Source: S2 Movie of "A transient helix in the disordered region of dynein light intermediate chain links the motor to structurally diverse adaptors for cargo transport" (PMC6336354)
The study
Dynein is a motor that carries cargo along microtubules; in these axons its direction is toward the cell body. The authors study the C-terminal region of one dynein subunit, the light intermediate chain (DLI-1 in C. elegans), using purified proteins and genome-edited worms.

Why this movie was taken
It is part of the cargo transport tests in living worms. Top panel: dli-1(wild type). Bottom panel: dli-1(L396A/L397A), in which two leucines in a conserved short C-terminal segment are changed to alanine. Each shows an axon of an ALM touch receptor neuron in an L4 larva paralysed with levamisole, in a region about 50 µm from the cell body, which lies to the right. The marker is TOMM-20(1–54)::mKate2, which labels mitochondria; signal appears dark on a light background. Each frame is a maximum projection of a spinning-disk confocal z-stack (5 × 0.5 µm), taken every 5 s for 5 min. Scale bar 10 µm. No clock is printed.

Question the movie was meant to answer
How do mitochondria behave over time in the axon of each genotype, including any movement, its direction and its speed?

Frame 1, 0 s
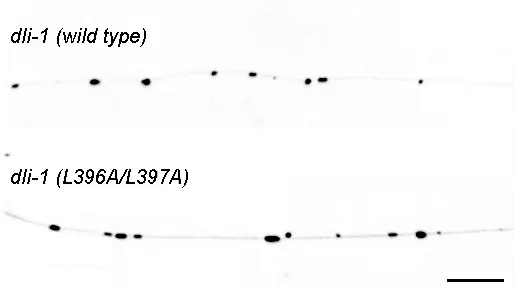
Each panel shows a stretch of a touch receptor axon, a long thin process that depends on motor transport to distribute its mitochondria. In such axons the microtubules point their plus ends away from the soma, so kinesin-1 generally carries mitochondria outward and dynein carries them back toward the cell body. In other systems, the C-terminal region of the light intermediate chain contains a short helix that binds activating adaptors, which join dynein to dynactin and cargo to make a processive motor. Changing two leucines there to alanine probably weakens that contact. The test is whether mitochondria still travel toward the soma, and whether outward movement, often coupled to dynein, changes too.

At the start, both axons contain discrete mitochondria, reported by the TOMM-20 outer-membrane anchor, separated by long stretches holding only faint signal. The wild-type axon has about nine, from small puncta to short rods of 1–2 µm; the mutant has about ten, some larger and closely grouped. So mitochondria have reached this region in the mutant, and outward delivery has not been abolished. The larger mutant bodies could be elongated or touching organelles, but one axon per genotype cannot establish a difference. A single frame cannot distinguish docked mitochondria, usually the majority in mature axons, from ones in transit.

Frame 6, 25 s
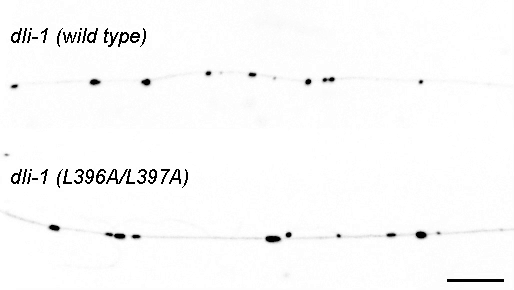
In the wild-type axon, two mitochondria are being pulled in opposite directions. The short rod beside a round neighbour stretches and pinches by 20–25 s into two lobes still joined by a thin bridge, the leading one about 1 µm closer to the soma. That direction fits dynein, but the advance averages only about 0.05 µm/s, far below a typical motor run, so the pair is probably tethered or loaded with opposing motors. This could be fission under way or two touching mitochondria being drawn apart; the outer-membrane marker cannot tell. Further out, another mitochondrion shifts about 1 µm away from the soma, mostly in the last 5 s, probably by kinesin-1, leaving a faint fragment behind.

The mutant mitochondria are not frozen: a small one moves somaward against its larger neighbour, then draws back by 25 s, with almost no net progress. Most organelles in both axons stay docked. Neither axon shows a long run, so these seconds do not yet separate the genotypes.

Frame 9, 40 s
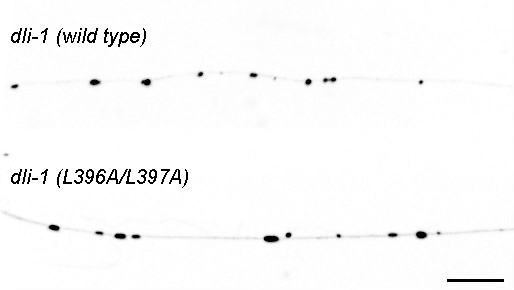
In both axons, one mitochondrion creeps away from the soma, probably drawn by kinesin-1, so outward pulling still works in the L396A/L397A mutant. The wild-type organelle that had started outward covers about 1 µm by 30 s, then nearly stalls, gaining only about 0.3 µm more. The faint fragment it left behind stays put, which suggests that fragment is anchored or lacks engaged motors.

In the mutant, the small mitochondrion that had drawn back from its larger neighbour now separates clearly, moving about 1 µm in the first 5 s and another 0.8 µm over the next 10 s. Its earlier recoil was therefore probably the start of this outward movement. Both peak near 0.2 µm/s before slowing, perhaps because of tethers, crowding or opposing motors.

Somaward movement is negligible: the leading member of the wild-type pair gains only a few tenths of a micrometre. Most other mitochondria remain docked, so dynein's contribution is still untested.

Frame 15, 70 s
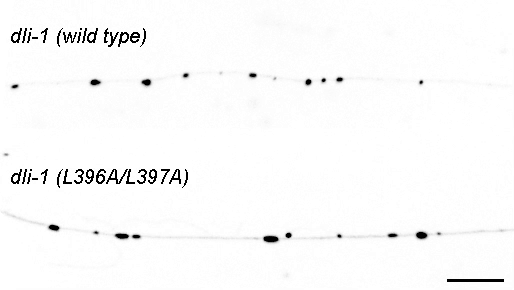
The wild-type axon now shows a clear somaward step, with the leading half of the pair advancing about 1 µm between 65 and 70 s, roughly 0.2 µm/s, probably on dynein. The thin bridge between the halves persists until 65 s and is gone at 70 s. The trailing half shifts slightly outward as the bridge disappears, like recoil from released tension. This favours fission, although a parted contact between two mitochondria remains possible. Meanwhile, the outward-moving organelle resumes its stop-and-go travel, gaining about 2.6 µm, presumably on kinesin-1.

In the mutant, the small mitochondrion that had moved outward stretches and resolves into two puncta by 55 s. The outer one stays nearly put while the other edges somaward, then is no longer separate at 70 s. It probably reached or fused with the larger mitochondrion, though fading or loss of focus is possible. Short somaward movement is thus not abolished in the mutant; neither axon shows a sustained somaward run.

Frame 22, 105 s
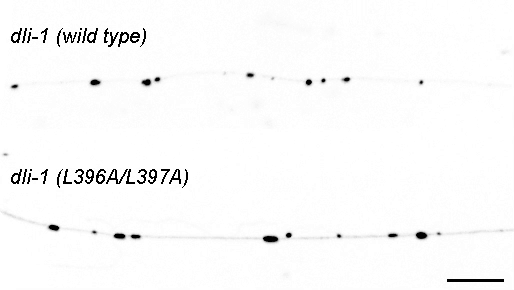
Kinesin-1 is probably driving the longest excursion so far: a small wild-type mitochondrion travels about 5 µm away from the soma toward a docked neighbour. Its motors engage in bursts. It covers about 1.4 µm by 80 s and another 2.4 µm by 90 s, almost stalls until 100 s, then gains nearly 1 µm. Its peak of about 0.24 µm/s may reflect intermittent engagement, drag or opposing motors. The two remain distinct, so contact or fusion is not established.

The leading half of the separated wild-type pair, after pausing, creeps about 1 µm somaward, mainly after 90 s, while its partner stays put. Continued movement without a visible bridge suggests its own motor, probably dynein, rather than simple recoil.

In the mutant, material briefly spans a closely spaced pair at 95 s, appears as a small piece between them at 100 s, then is no longer separate at 105 s. It may have joined the somaward neighbour, but its fate is uncertain. No mutant mitochondrion makes a comparable run, though one axon cannot establish a defect.

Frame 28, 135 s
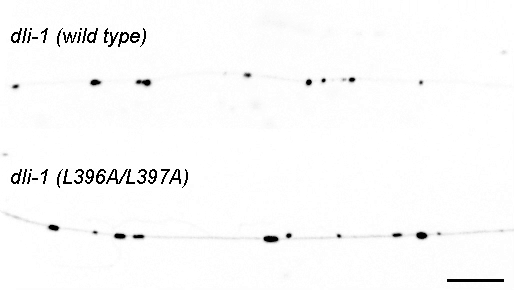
Wild-type transport now works in both directions. The small mitochondrion, still probably on kinesin-1, reaches its docked neighbour by 110 s and emerges on its outer side by 115 s, covering about 3 µm at 0.3 µm/s before slowing. It probably squeezed past, though brief fusion and division would look similar.

A second faint fragment, between two mitochondria near the middle of the axon, makes the first fast somaward run. It leaves its site after 125 s, and a spot of similar signal appears 4.8 µm closer to the soma at 130 s, about 1 µm/s, consistent with processive dynein. At 135 s faint material lies about 8 µm further on, just behind the leading half of the divided pair. If that is the same fragment it reached 1.6 µm/s, near the 1.8 µm/s average of other retrograde particles in a worm axon [PMC10369933]; it could instead be a piece shed by that larger mitochondrion, which trailed a tail at 105–115 s. The leading half itself advances until 110 s, slips back about 0.6 µm by 125 s, then steps about 1 µm somaward after 130 s, so its dynein does not hold continuously.

In the mutant, two mitochondria creep 0.5–0.8 µm somaward without a comparable run. Somaward force may persist, but one axon cannot establish reduced processivity.

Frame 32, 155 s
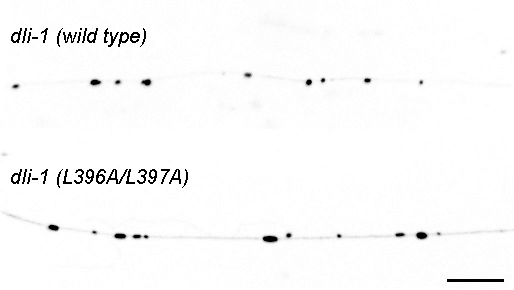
In the wild-type axon, motors again carry mitochondria both ways. A small mitochondrion, probably on kinesin-1, leaves its larger neighbour and travels about 3.7 µm away from the soma, accelerating from under 0.1 to about 0.35 µm/s, as if a tether gave way or more motors engaged.

The leading half of the divided pair gains about 2.7 µm more, pausing between 145 and 150 s before a 1.5 µm step. Advance and pause without slipping back in these seconds fit dynein engaging in bursts. Faint material that lay behind it at 135 s appears ahead of it at 145 s, then is no longer separate at 155 s. A fragment may have overtaken it and then fused or overlapped with it, or its own tip may have stretched forward.

In the mutant, one rod extends somaward and by 155 s resolves into two, probably by fission, although a thin connection could remain. The new punctum makes no onward run. A second rod, near the most somaward large mitochondrion, keeps creeping: it has gained about 1.7 µm since 95 s, at only about 0.03 µm/s. Somaward force, probably from dynein, thus persists and can act for a minute, but far more slowly than the wild-type bursts.

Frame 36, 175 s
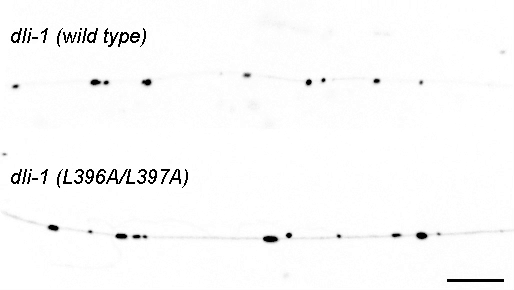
Wild-type mitochondria keep travelling in both directions, in bursts. The larger somaward-moving one pauses until 160 s and creeps about 0.5 µm by 170 s. It then steps just over 1 µm in 5 s, about 0.2 µm/s, which fits intermittent dynein engagement against a tether or opposing kinesin. The faint fragment never reappears as this mitochondrion advances, so fusion or joint transport now seems likelier than chance overlap, although fading remains possible.

The small wild-type mitochondrion, presumably on kinesin-1, slows to about 0.1 µm/s as it moves another 2 µm outward and nears a docked neighbour. Crowding or fewer engaged motors could explain the slowing.

In the mutant, a small punctum and a rod beside a large mitochondrion each shift about 0.8 µm away from the soma, the rod only after 165 s. Weak outward pulling thus persists. The punctum from the recent apparent division stays beside its partner, so its somaward extension has still not become a run.

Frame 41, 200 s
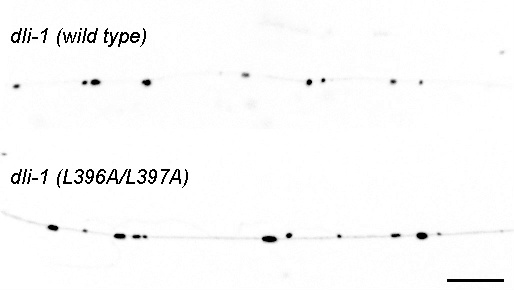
In the wild-type axon, opposing motors still carry mitochondria both ways. The small outward-moving one, presumably on kinesin-1, merges into the inner side of its docked neighbour's outline by 185 s and bulges from the outer side at 190 s. A similar small punctum is distinct there by 195 s, having covered nearly 3 µm in 10 s, and pauses. The docked rod stays put and neither organelle's signal changes much, so this repeats the earlier pattern. Squeezing past remains the simplest reading, but brief fusion and division with little exchange would look alike.

The somaward mitochondrion, probably on dynein, gains another 3 µm. It moves at up to about 0.2 µm/s until 185 s, nearly stops, then resumes at just over 0.1 µm/s. Unlike its slip at 110–125 s, this stall involves no backward movement, so dynein seems to keep its hold or to re-engage before an opposing pull wins.

In the mutant, the small punctum drifts about 1 µm further outward, mostly by 185 s, while the others hold position. Weak outward motility persists, but no somaward run appears, including from the recently separated punctum.

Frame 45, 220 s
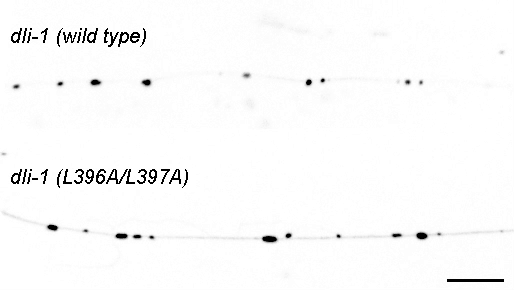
Motors in the wild-type axon still drive travel both ways. The small outward-moving mitochondrion, probably on kinesin-1, hesitates beside the docked organelle until 205 s, then pulls clear and covers about 4 µm in 15 s, peaking near 0.3 µm/s. That speed-up fits release from crowding or a transient contact.

The somaward mitochondrion, probably on dynein, gains about 2 µm by 210 s, then slows to under 0.1 µm/s. As it slows, it is nearing another mitochondrion and leaves a faint piece stationary behind it, visible from 210 s at a site that was empty before it arrived. The piece could be newly divided or the earlier fragment detaching, so my suggestion that the fragment had fused is less secure.

In the mutant, the recently separated punctum now leaves its partner and creeps steadily somaward, about 1.3 µm at 0.06 µm/s. It does so about 45 s after the two resolved, so division may have been needed for it to move but did not start the movement at once. Some somaward force persists, probably from residual dynein activity, at about half the average speed of the wild-type somaward mitochondrion over these 20 s, and most other mutant mitochondria stay docked.

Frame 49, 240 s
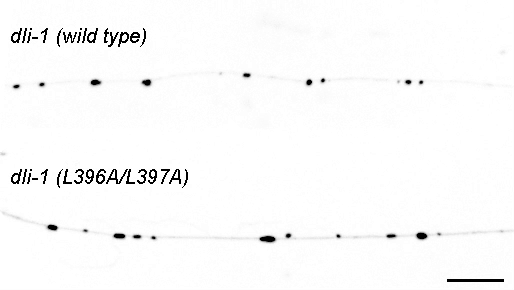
Outward transport, probably by kinesin-1, continues in both axons, while somaward movement stalls in both. The small wild-type mitochondrion travels another 3.2 µm away from the soma. It slows to about 0.13 µm/s after its earlier burst, then picks up to 0.2 µm/s without stopping, which fits a varying number of engaged motors or changing drag.

The wild-type somaward mitochondrion stays parked about 2 µm short of the next one, with the faint piece still behind it. Because it stops before reaching its neighbour, direct collision does not explain the pause; a tether, dynein release or balanced motors could.

In the mutant, the separated punctum gains only about 0.4 µm somaward by 230 s, then halts, so its slow creep does not become a sustained run. The rod beside a large mitochondrion instead creeps about 1 µm outward after 225 s, at roughly 0.06 µm/s. Outward force therefore persists in the mutant, though its movements remain short and slow.

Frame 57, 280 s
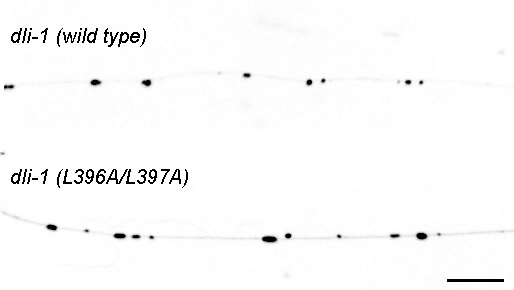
Kinesin-1 probably keeps pulling the small wild-type mitochondrion away from the soma. It speeds up from about 0.1 to 0.3 µm/s and reaches the next docked organelle by 255 s. The two form one compact body through 265 s, then show as two touching puncta by 275 s. Unlike the earlier passes, the whole unit has now shifted outward, its inner part lying nearly 1 µm beyond the old docking site. The newcomer may have loosened or dragged its neighbour through a transient contact. Fusion followed by division would look alike, and the pair now sits at the edge of the field.

The wild-type somaward mitochondrion stays parked with its faint piece behind it, so dynein has not visibly re-engaged.

In the mutant, the rod that had crept outward returns about 0.7 µm somaward, mostly by 255 s, while a small punctum slips about 0.4 µm outward. This back-and-forth fits weak opposing pulls or elastic tethers, and somaward force, if dynein supplies it, still yields no run.

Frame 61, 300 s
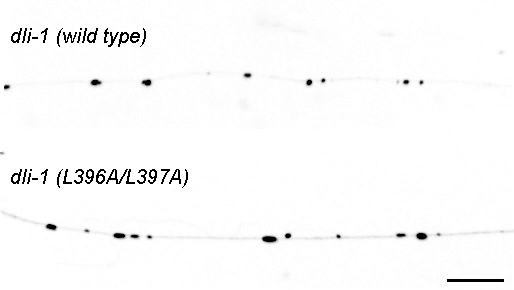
Dynein probably still pulls in the mutant, but weakly: the rod beside the most somaward large mitochondrion creeps about 1 µm toward the soma. It slows from roughly 0.09 µm/s in the first 5 s to almost nothing by 300 s, stopping short of its neighbour at about the position it reached in its slow creep at 165 s. A growing tether load or dynein detachment could explain the fading.

In wild type, the parked somaward mitochondrion slips back about 0.4 µm between 285 and 290 s, its second reversal after the one at 110–125 s, which fits lost dynein hold or brief opposing pull. The faint fragment that the outward traveller left behind at the start stays near its site until 295 s, then jumps nearly 2 µm outward in 5 s, about 0.35 µm/s, probably on kinesin-1. It is thus not permanently anchored. The pair at the field edge becomes one visible body by 290 s; its outer member may have left or merged.

Over five minutes, only the wild-type axon shows sustained runs, in both directions. The mutant's movements stay short and slow both ways, consistent with weakened dynein activation and coupled outward transport, though these are single axons.

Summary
Most mitochondria in both axons stay docked, while a few move under motors that probably oppose one another: kinesin-1 outward, dynein toward the soma. In wild type, a joined pair separates at 65–70 s. Its larger, leading half then advances in bursts of up to about 0.3 µm/s, reaching about 12 µm closer to the soma by 220 s. It slips back about 0.6 µm at 110–125 s, and again slightly after it parks. A small mitochondrion travels outward from the start, apparently passing docked neighbours at 105–115 s and 185–195 s. It reaches another at 255 s, about 34 µm out if it is one organelle throughout. A faint fragment makes a brief, faster somaward run from 125 s.

In L396A/L397A, force is generated both ways but yields only short, slow movement. A small punctum shifts outward early and ends nearly 4 µm from its start. One rod creeps about 2 µm somaward over 95–165 s, then moves back and forth. Another divides or separates by 155 s, and its new punctum creeps about 1.7 µm somaward between 200 and 230 s, then stops.

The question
Partly answered. In wild type, mitochondria make sustained, interrupted runs both ways: somaward about 0.05–0.3 µm/s while moving (70, 155 and 220 s), with one fragment near 1 µm/s (125–130 s), and outward about 0.1–0.35 µm/s (25, 70, 155 and 220 s). In the mutant, most positions barely change between 0 and 300 s. Movements are mostly 1 µm or less, the longest somaward ones about 2 µm, usually below 0.1 µm/s, with early outward steps near 0.2 µm/s. Somaward movement is reduced but not absent, and outward movement is also weaker. This fits impaired dynein activation with coupled kinesin transport: in the same neuron type, dynein heavy chain mutants lose about two thirds of outward mitochondrial flux [PMC5997755]. But one axon per genotype, with few moving organelles, cannot establish frequency, speed or cause.

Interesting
1. The outward wild-type mitochondrion merges with docked neighbours, and a similar one emerges beyond, with little change in the signal of either. It could squeeze past, or fuse and divide, exchanging contents, as moving and stationary mitochondria do in fly axons [PMC4705540]. Apparent passage is fairly certain; the mechanism is not. Photoconverting the traveller's matrix, and repeating in *fzo-1* or *drp-1* mutants, would distinguish these.

2. In both genotypes, one part of a separating pair moves somaward: the larger part in wild type, at once; the smaller in the mutant, about 45 s later. Division may free a motile part from an anchored one, and motor tension may help the split, so size alone does not decide which part moves. I am moderately sure of the sequence, less of true division. Matrix and DRP-1 markers, with *drp-1* loss, would test it.

3. The faint wild-type fragment moves at about 1 µm/s, or up to 1.6 µm/s if material seen 5 s later is the same object, several times faster than larger mitochondria. Lower drag or fewer opposing motors could explain this, or it could be a mitochondria-derived vesicle. I am fairly sure of the first step and unsure of the rest, because its track spans few frames. Faster imaging with a matrix marker, relating speed to size across many axons, would test this.

